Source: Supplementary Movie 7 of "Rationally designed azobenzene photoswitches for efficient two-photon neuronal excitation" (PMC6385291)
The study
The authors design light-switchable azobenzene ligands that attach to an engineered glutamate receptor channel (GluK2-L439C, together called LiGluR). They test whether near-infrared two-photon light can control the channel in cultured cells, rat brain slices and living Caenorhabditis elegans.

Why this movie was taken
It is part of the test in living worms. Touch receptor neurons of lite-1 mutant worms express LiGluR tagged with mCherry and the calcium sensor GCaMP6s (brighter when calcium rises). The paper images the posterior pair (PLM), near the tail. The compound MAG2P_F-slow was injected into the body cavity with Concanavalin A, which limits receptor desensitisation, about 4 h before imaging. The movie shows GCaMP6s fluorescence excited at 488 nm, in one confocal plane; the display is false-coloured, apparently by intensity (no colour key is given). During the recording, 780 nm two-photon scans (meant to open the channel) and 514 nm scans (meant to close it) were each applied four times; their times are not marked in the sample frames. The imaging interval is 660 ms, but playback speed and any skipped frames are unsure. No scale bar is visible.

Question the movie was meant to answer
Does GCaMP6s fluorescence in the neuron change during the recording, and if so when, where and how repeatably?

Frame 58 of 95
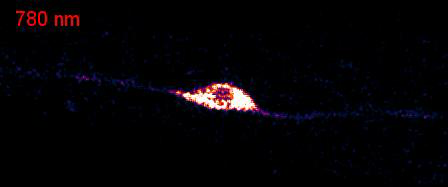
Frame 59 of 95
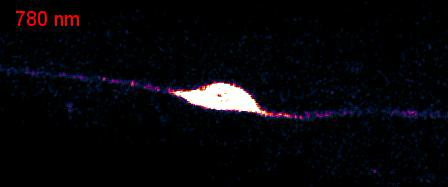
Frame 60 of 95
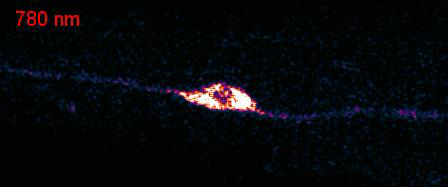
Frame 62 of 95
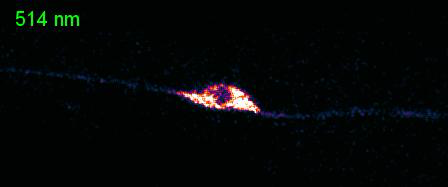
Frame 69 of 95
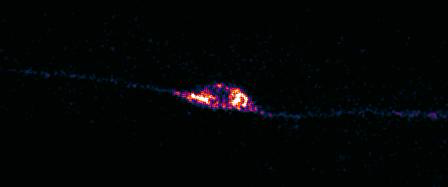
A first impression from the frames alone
One process brightens briefly, with beads, during the closing light, just before the cell body's calcium signal falls. Seen in frames: at frame 65 the tapered-end process carries a line of bright grains and its base is saturated. The opposite process and the background stay dim, and the process is back to a faint line by frames 68-69. The notes record beads at the same sites in frames 65 and 66, an approximately threefold rise, and loss by frame 67. Focus alone should also change the width of the process, and it was already thin at frame 62. Established: 514 nm should straighten the azobenzene and close LiGluR, so a new rise here is unexpected. Inference: this could be a regenerative or compartment-restricted calcium event, for example voltage-gated entry in one neurite as the cell leaves a long depolarisation, release from internal stores, or a mechanically evoked response to slight movement. Weak excitation of GCaMP6s by a 514 nm scan region that covers only this side is a real alternative.

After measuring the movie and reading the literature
One neurite brightens alone during closing light
In one recording of a worm touch neuron, one of its two processes became about three times brighter for two images while the channel-closing light was on; this may be a local calcium event like those since described in such processes, but a focus shift is not fully excluded.

What is missing comes first: the red channel of these frames, scan times for the 514 nm light and vehicle worms are not available, so neither calcium nor a light trigger can be proved. The count is one event in one process of one cell, in one of two worm recordings.

The cell is a PLM touch neuron carrying a light-gated glutamate channel and a calcium sensor; 514 nm light is meant to close the channel. The first reader saw one process brighten during that light, and it did. At frames 65 and 66 it reads 228 and 222, against 65-88 in neighbouring frames, while the opposite process stays at 88-96. The left/right ratio is 10-11 robust standard deviations above its median; no other frame passes 4.7. The rise peaks almost fivefold some 70 pixels from the cell body and fades at the far end. Its bright grains are mostly standing structure. The cell body falls from the next frame.

Simple artefacts fit poorly. Background is steady, and the same image rows across the cell body do not rise, unlike frame 59, where the whole cell flashes. A one-sided 514 nm region conflicts with the whole-field flashes stated in Methods. Focus is the main rival. Integrated intensity rises 2.8-fold with little change of width or position, which speaks against it; but the profile is slightly narrower at frame 65, the signal goes faster than GCaMP6s usually allows (established knowledge), and in Movie 6 both processes brighten when the light changes.

The best account is a local calcium event, about 60%, more likely spontaneous than triggered (inference). Movie 6 has no clear repeat mid-process, though its far-left segment rises slowly, about 1.5-fold, in the same block, which is ambiguous. Movies 3-5 cannot test it.

The source paper does not report it. Fig. 7, the only figure of this experiment, plots averages; its sharp spike matches frame 59, not this event. Keyword passages of the supplements say nothing on it. The nearest known result that I opened, PMC13518797, describes infrequent spontaneous calcium activity confined to touch-neuron neurites in immobilised worms; I did not see its supplementary figures. If this is calcium, it is most simply another case of that. Only its coincidence with closing light is left as new, and one event cannot carry it.

The useful test is the raw red channel at frames 64-67: a matching rise means movement or focus, a flat trace means calcium. Repeated 514 nm trials with vehicle worms would then test for a trigger.

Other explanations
1. Local tilt or focus change of this process: about 27%. For: the process is sharper in the 514 nm block than during most of the 780 nm block (SD 2.1-2.4 against up to 2.9), SD dips to 1.8 at frame 65, the return is fast, and in Movie 6 both processes brighten when 405 gives way to 514 nm (114 to 147 and 89 to 143), so changing the light can alter process brightness without a local event. Against: width at frame 66 (2.1) matches frames 64 and 67 (2.2, 2.1) at 2.5-2.8 times the area; SD 1.8 also occurs at dim frames 69 and 72; centroid -0.2 to 0.0 px; the right part of the cell body moves 0.7 px or less; pinhole about 500 um, thick section (inference).
2. 514 nm region covering only this side: under 2%. Methods state whole-field photostimulation flashes.
3. Leak of 514 nm light, or detector/gain jump: about 5%. Against: no background rise, and the same rows across the cell body do not rise. Positive comparison: frame 59 raises both processes, nucleus and cell body.
4. Noise, duplicate frame, compression: under 2%.
5. Triggered by 514 nm or channel closing: about 10%, inside the calcium total. For: it falls inside the 7-frame block and before the cell-body drop. Against: no clear repeat in Movie 6; n = 1.
6. Movement-evoked mechanical response: about 10%, inside the calcium total; no movement seen.
7. Residual LiGluR current or other: about 4%; would be expected in both processes.

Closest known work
PMC13518797 (2026, opened; passages read; its Supplementary Figs 2a and 7 not seen): 'infrequent spontaneous calcium activity confined to the neurites of TRNs' without cell-body transients in immobilised worms, and 'occasional stochastic calcium spikes in their sensory dendrite'. Same: cell class, GCaMP6s, confinement to a neurite. Different: no LiGluR, photoswitch or 514 nm light; here the near tip of the cell body also brightens. Left as new: only the coincidence of 1 event with a closing-light block.
PMC6385291 (source, opened): averages only.
PMC6325537 (RIA interneuron; search result only, a check, not opened): a different neuron; compartments recalled as a lead, not checked.
PMC3604637 (LiGluR calcium photocurrents in hippocampal neurons; search result only, a check, not opened).

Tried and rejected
- Row- or column-timed light or gain blip: same rows across the cell body and background beside the process do not rise.
- Whole-cell movement: right-part shift 0.7 px or less at frames 64-67, centroid stable. An all-cell registration gave up to 1.1 px in x, possibly biased by the brightening.
- Whole-field focus: opposite process steady in width and intensity.
- Repeats in Movie 7: on the left process only frames 65-66 and whole-cell flash frame 59 exceed 5 robust SD; on the right, frame 59 and two isolated bins in dim baseline frames 32 and 39. In Movie 6, five isolated right-side bins exceed 5 SD, so this local test has some false positives.
- Measurements against a clean reading: bead correlation only slightly above unrelated pairs; x 195 cell-body rise is near earlier scatter; ratio drift at frames 47-50.
- Caution: at frame 47 tissue background rises with the cell (7.5 to 21.1), so the main 780 nm response in display units may include an acquisition change; background is steady at frames 64-67.
- Fig. 7 bars start about 3 s after the plotted rise, so stimulus times are not exact.

